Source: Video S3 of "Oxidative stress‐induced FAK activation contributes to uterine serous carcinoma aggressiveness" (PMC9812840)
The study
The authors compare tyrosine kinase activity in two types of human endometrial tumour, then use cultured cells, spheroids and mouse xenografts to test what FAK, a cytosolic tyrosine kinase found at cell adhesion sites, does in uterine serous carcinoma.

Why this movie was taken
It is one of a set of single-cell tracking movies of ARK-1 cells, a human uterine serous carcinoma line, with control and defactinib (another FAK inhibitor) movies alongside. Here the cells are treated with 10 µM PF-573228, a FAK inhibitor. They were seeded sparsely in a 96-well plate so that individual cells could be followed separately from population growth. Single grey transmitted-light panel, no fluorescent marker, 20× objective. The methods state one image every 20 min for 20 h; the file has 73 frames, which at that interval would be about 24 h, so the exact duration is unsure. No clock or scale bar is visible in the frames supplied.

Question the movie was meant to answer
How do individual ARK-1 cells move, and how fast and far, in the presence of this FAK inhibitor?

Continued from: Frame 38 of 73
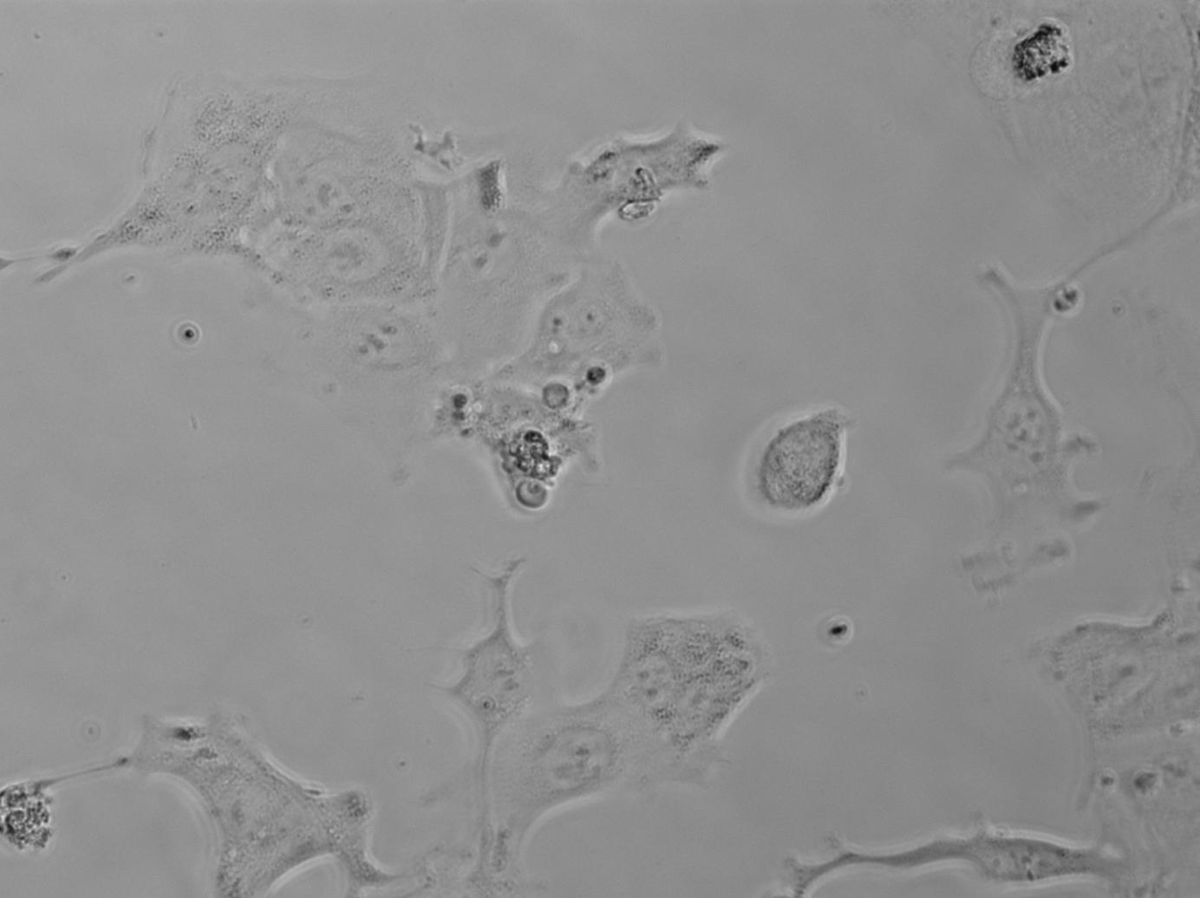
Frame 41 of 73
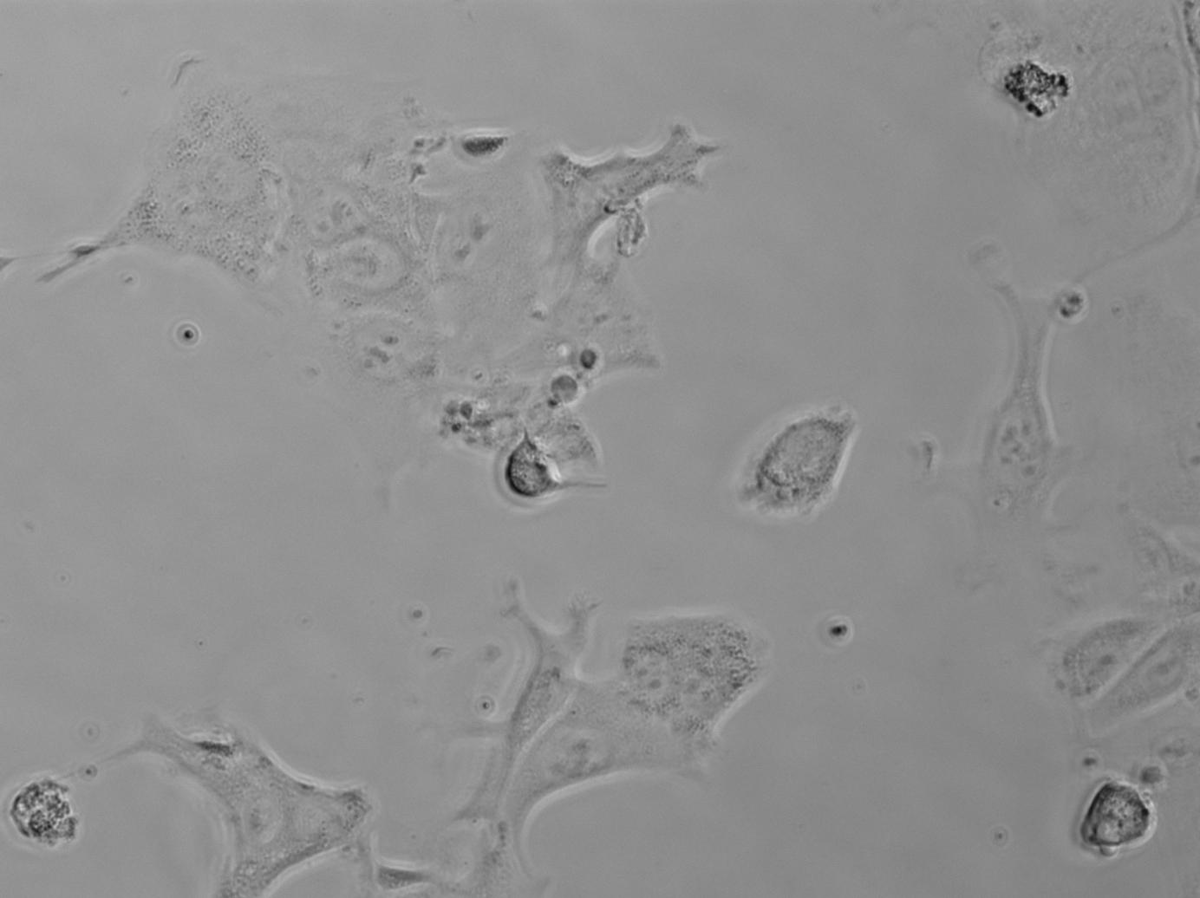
Contractility now dominates in two cells, while others keep spreading under the inhibitor. The long spindle at the lower right thickens by frame 39, leaves only one taut process by frame 40 and is compact by frame 41, the process gone. Its far adhesions evidently released within two intervals despite FAK inhibition. This may be mitotic rounding or collapse of a migrating cell; its fate would decide.

The joined pair's vesiculated lower cell does not fragment further: its mass regains a smooth, rounded outline by frame 40, then becomes a teardrop with thin strands. Reversible blebbing therefore fits better than apoptosis, though a dying, condensing cell is still possible.

The upper-centre cell extends a sheet down over the cluster, leaving a tense concave free edge. The bottom-edge cell broadens against the fan-shaped pair and forks its front, its nucleus shifting only slightly. At the right edge, the broad sheet resolves into two parallel cells with a sharp border.

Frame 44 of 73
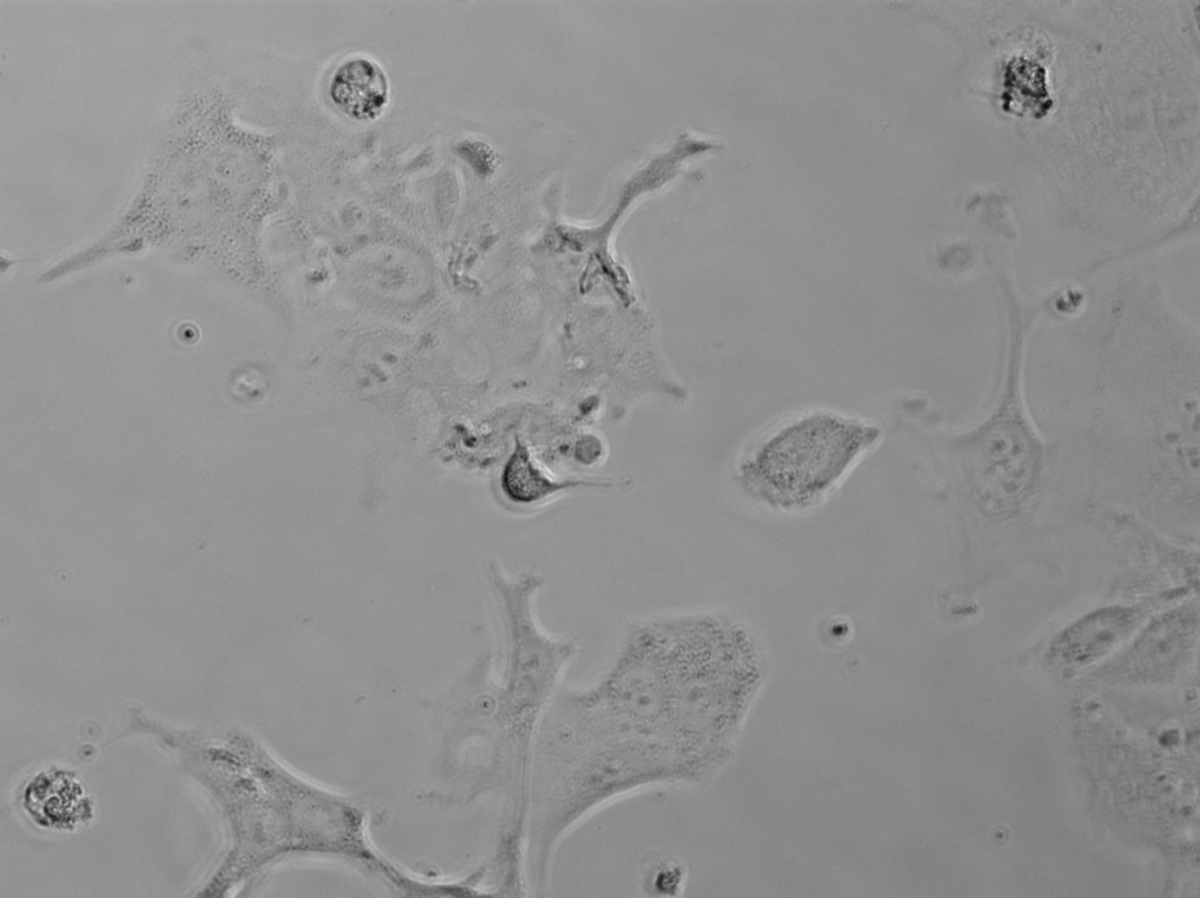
FAK inhibition does not stop a fully collapsed cell from rebuilding its adhesions. The compact lower-right cell puts out a small point in frame 42, flattens by frame 43 and is a thin granular sheet by frame 44, about an hour in all at the stated rate. I see no paired daughters, so the earlier rounding looks more like contractile collapse than mitosis.

The upper-centre cell stays anchored at its outer tip while that arm narrows to a taut strap and its sheet over the cluster pulls out a corner, so its cytoplasm is probably shifting toward the cluster. The bottom-edge cell loses its forked front and narrows, whereas the fan-shaped pair flattens until its internal border fades, perhaps through overlap. The isolated cell lengthens its point with little body movement.

The joined pair's lower cell remains a teardrop, neither fragmenting nor respreading, so its fate is open. A vacuolated round cell appears suddenly above the cluster at frame 43, probably drifting in loose rather than crawling.

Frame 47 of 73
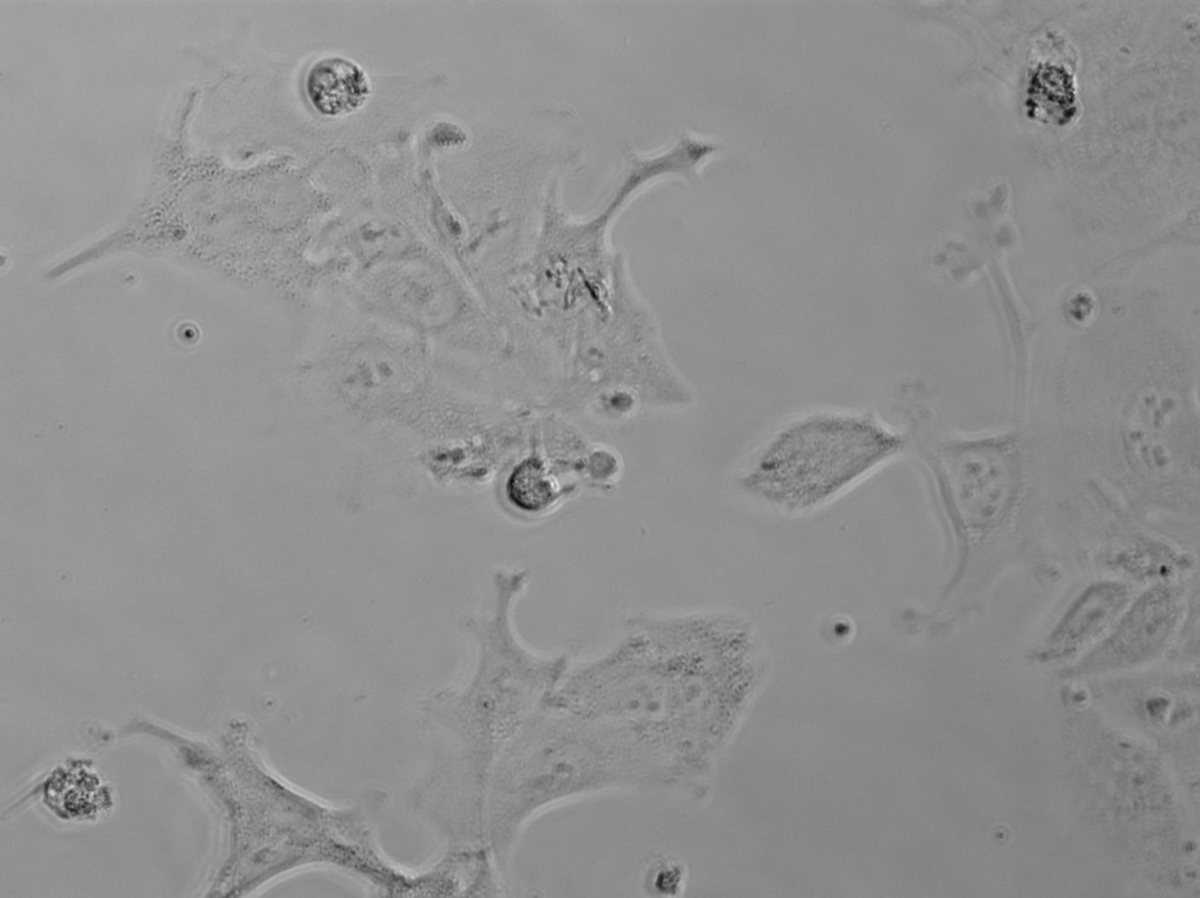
With FAK inhibited, the cells go on remodelling their adhesions, but mainly to redistribute mass. The cell beside the isolated granular cell thins its long upward process to a narrow strand while its branched tip stays put. Its curved arm extends the other way, yet its nucleus shifts only about a third of its length, so tip release is probably what limits it. The isolated cell flattens, and its point reaches this neighbour's margin by frame 47.

The bottom-edge cell turns its spindle into a thin lamella against the fan-shaped pair, so its narrowing at frame 44 was transient. The lower-left pair, two nuclei within one outline, narrows along a taut edge in frames 45–46, then respreads on that side within an interval. In the cluster, the upper-centre cell flattens inward from its anchored strap, while the granular outer-edge cell leaves a thin arm beside a deeply concave margin, probably under tension.

The joined pair's lower cell rounds up and loses most of its side strand; death or reversible contraction both remain possible.

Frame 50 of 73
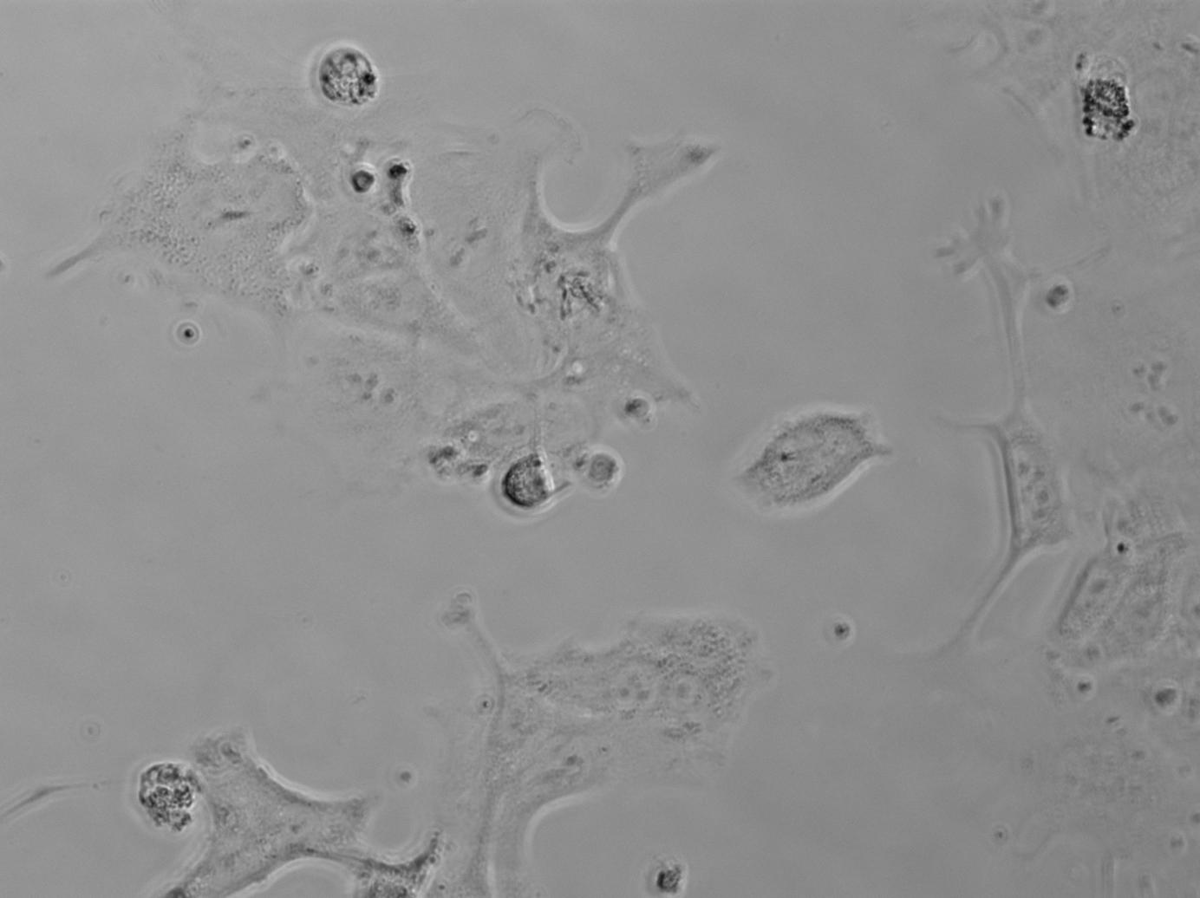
With FAK inhibited, cell contacts dissolve as readily as they form. The isolated granular cell pulls back its point, and by frame 49 it has parted from the neighbour it had just reached. That neighbour withdraws its near corner and carries its nucleus roughly half a nuclear length away, leaving a fine process behind. This mutual recoil could be contact inhibition of locomotion or simple release of tension; these frames cannot separate them. Its upper tip stays anchored, so body movement and rear release remain uncoupled.

The lower-left pair straightens its left arm in frame 48 and shortens it by frame 49, which brings the dark granular round cell against its side, so that cell is probably towed rather than crawling; a thin strand still runs from it to an outer anchorage. The pair keeps its link toward the bottom-edge cell through a thick, dark, granular stretch that contracts by frame 50, while the bottom-edge cell's front narrows to a knobbed process.

In the cluster, the thin granular process collapses by frame 49 into dark beads, probably a retracting or severed remnant. The upper-centre cell's strap holds beside a rounder, tense margin. The joined pair's lower cell remains round, its fate still open.

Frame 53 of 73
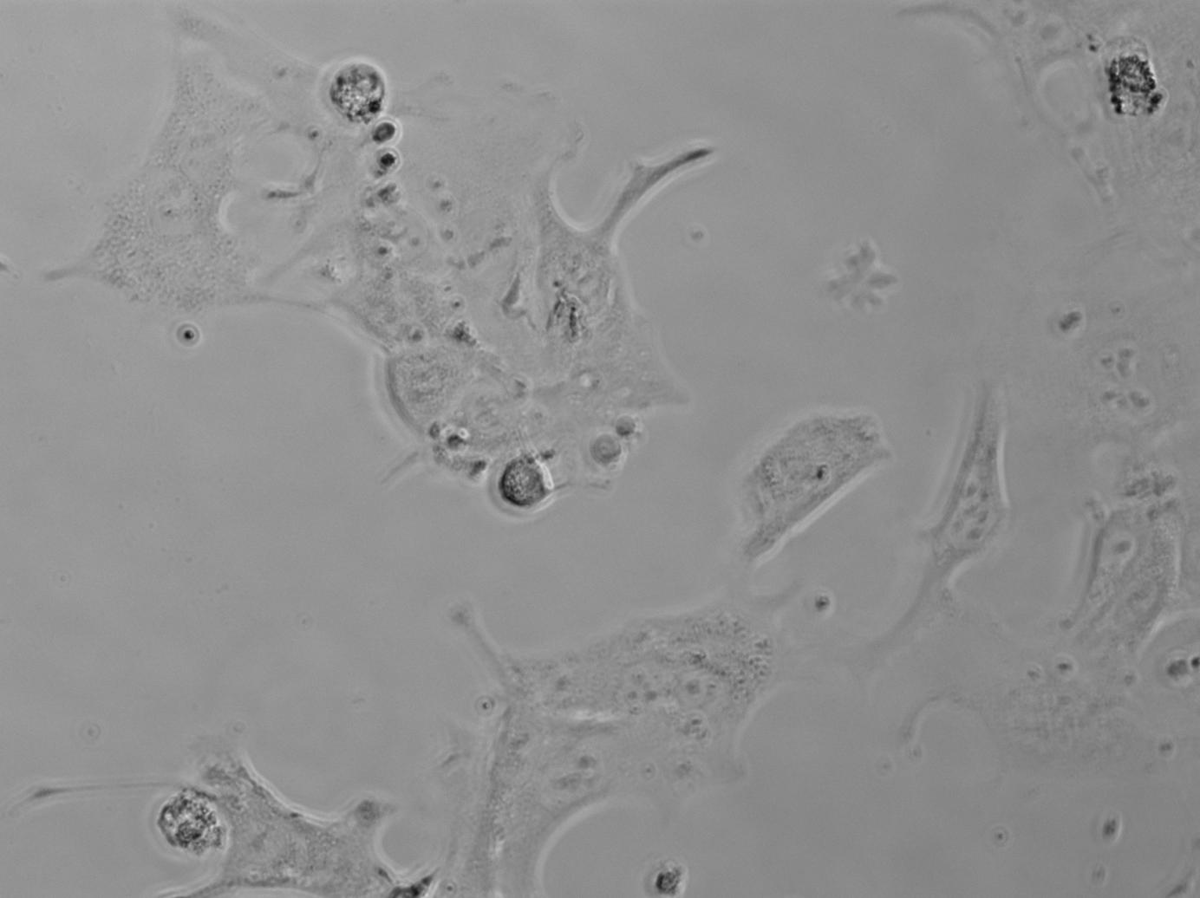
The cell beside the isolated granular cell comes close to freeing its long rear attachment. Its upper process bends as the branched tip shifts sideways by frame 51, thins to a double thread in frame 52 and cannot be followed in frame 53, while the star-shaped tip stays fixed to the plastic. The thread has either broken or become too fine to see. The body narrows, and its nucleus moves about one nuclear length, ending nearer the isolated cell, which favours tension release over contact inhibition as the cause of their recoil. Incomplete adhesion turnover under FAK inhibition would fit the fixed tip, but untreated cells keep such rear anchorages too.

Contractility also reshapes the cluster. A gap opens beside the upper-left granular cell in frames 51–52, leaving strands across it. Then, within one interval, the flat lower-left cell pulls in its thin lamella, its nucleus drawing inward behind a thick, rounded margin. Fine retraction fibres outside show where it had been attached; strain passed between neighbours may link the two events.

The isolated cell extends a new lower point, the upper-centre strap narrows with its tip fixed, and the joined pair's lower cell stays round.

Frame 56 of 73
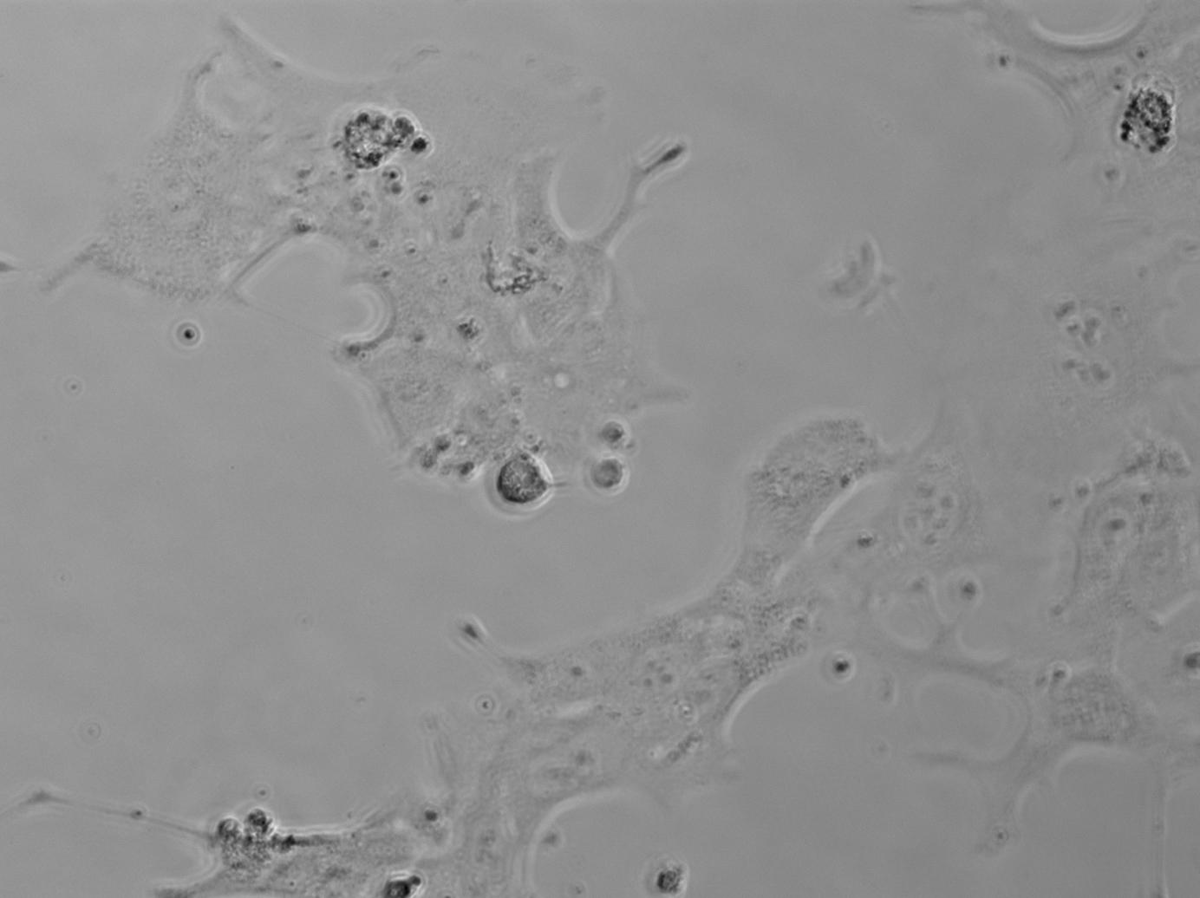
With FAK still inhibited, the cluster's lower-left cell collapses and respreads within about 40 min at the stated rate. It contracts into a blebbing knot by frame 54, then is flat again by frame 55 with its nucleus visible, so its cortex and adhesions recover quickly. This shows that vesiculation alone need not mean death here, although the joined pair's lower cell stays round and unresolved. Meanwhile the gap beside the upper-left granular cell opens into a deep arc by frame 55, and lamella partly refills it by frame 56.

The isolated cell joins its lower point to the fan-shaped pair, and its spindle-shaped neighbour flattens and meets it again, which further weakens contact inhibition. From frame 55 a fine thread again links that neighbour to its star-shaped tip, so the old anchorage was not abandoned for good. The lower-left pair also flattens and rejoins the bottom-edge cell's lamella. The lower-right granular sheet pulls in between branched, anchored arms.

The upper-centre strap's fine outer point is withdrawn by frame 56, but its dark end holds its place. The vacuolated round cell above the cluster and the dark round cell at lower left both become lumpy, perhaps as they die.

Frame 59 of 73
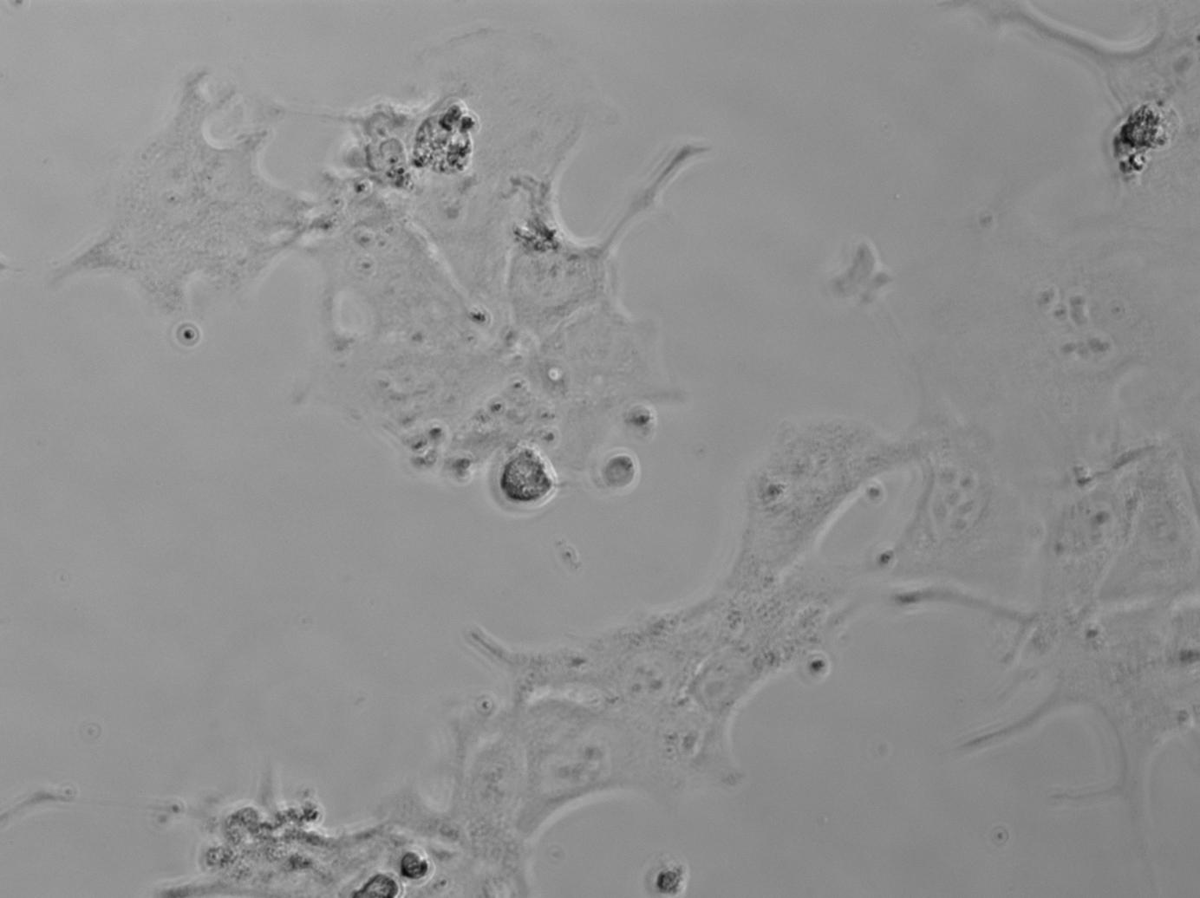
With FAK inhibited, neighbouring cells in the cluster now pull apart where they are joined and fill in elsewhere. The flat cell behind the long upper-left arm withdraws it after frame 57, and by frame 59 its cytoplasm is gathered into a thick body beside the vacuolated round cell, joined outward by one fine strand. A concave gap opens there, leaving the upper-left granular cell attached by a narrow bridge, probably under actomyosin tension. The vacuolated cell shifts the same way, so it is probably carried. Meanwhile lamella fills most of the deep arc by frame 58.

The upper-centre strap regains its fine outer point from frame 57, so its anchorage persists. The lower-right granular cell flattens and frees one long arm by frame 58, and the isolated cell's neighbour recoils, widening the gap between them.

The dark round cell at lower left disperses into vesicles, which favours death, though its cause is unknown. The joined pair's lower cell stays round.

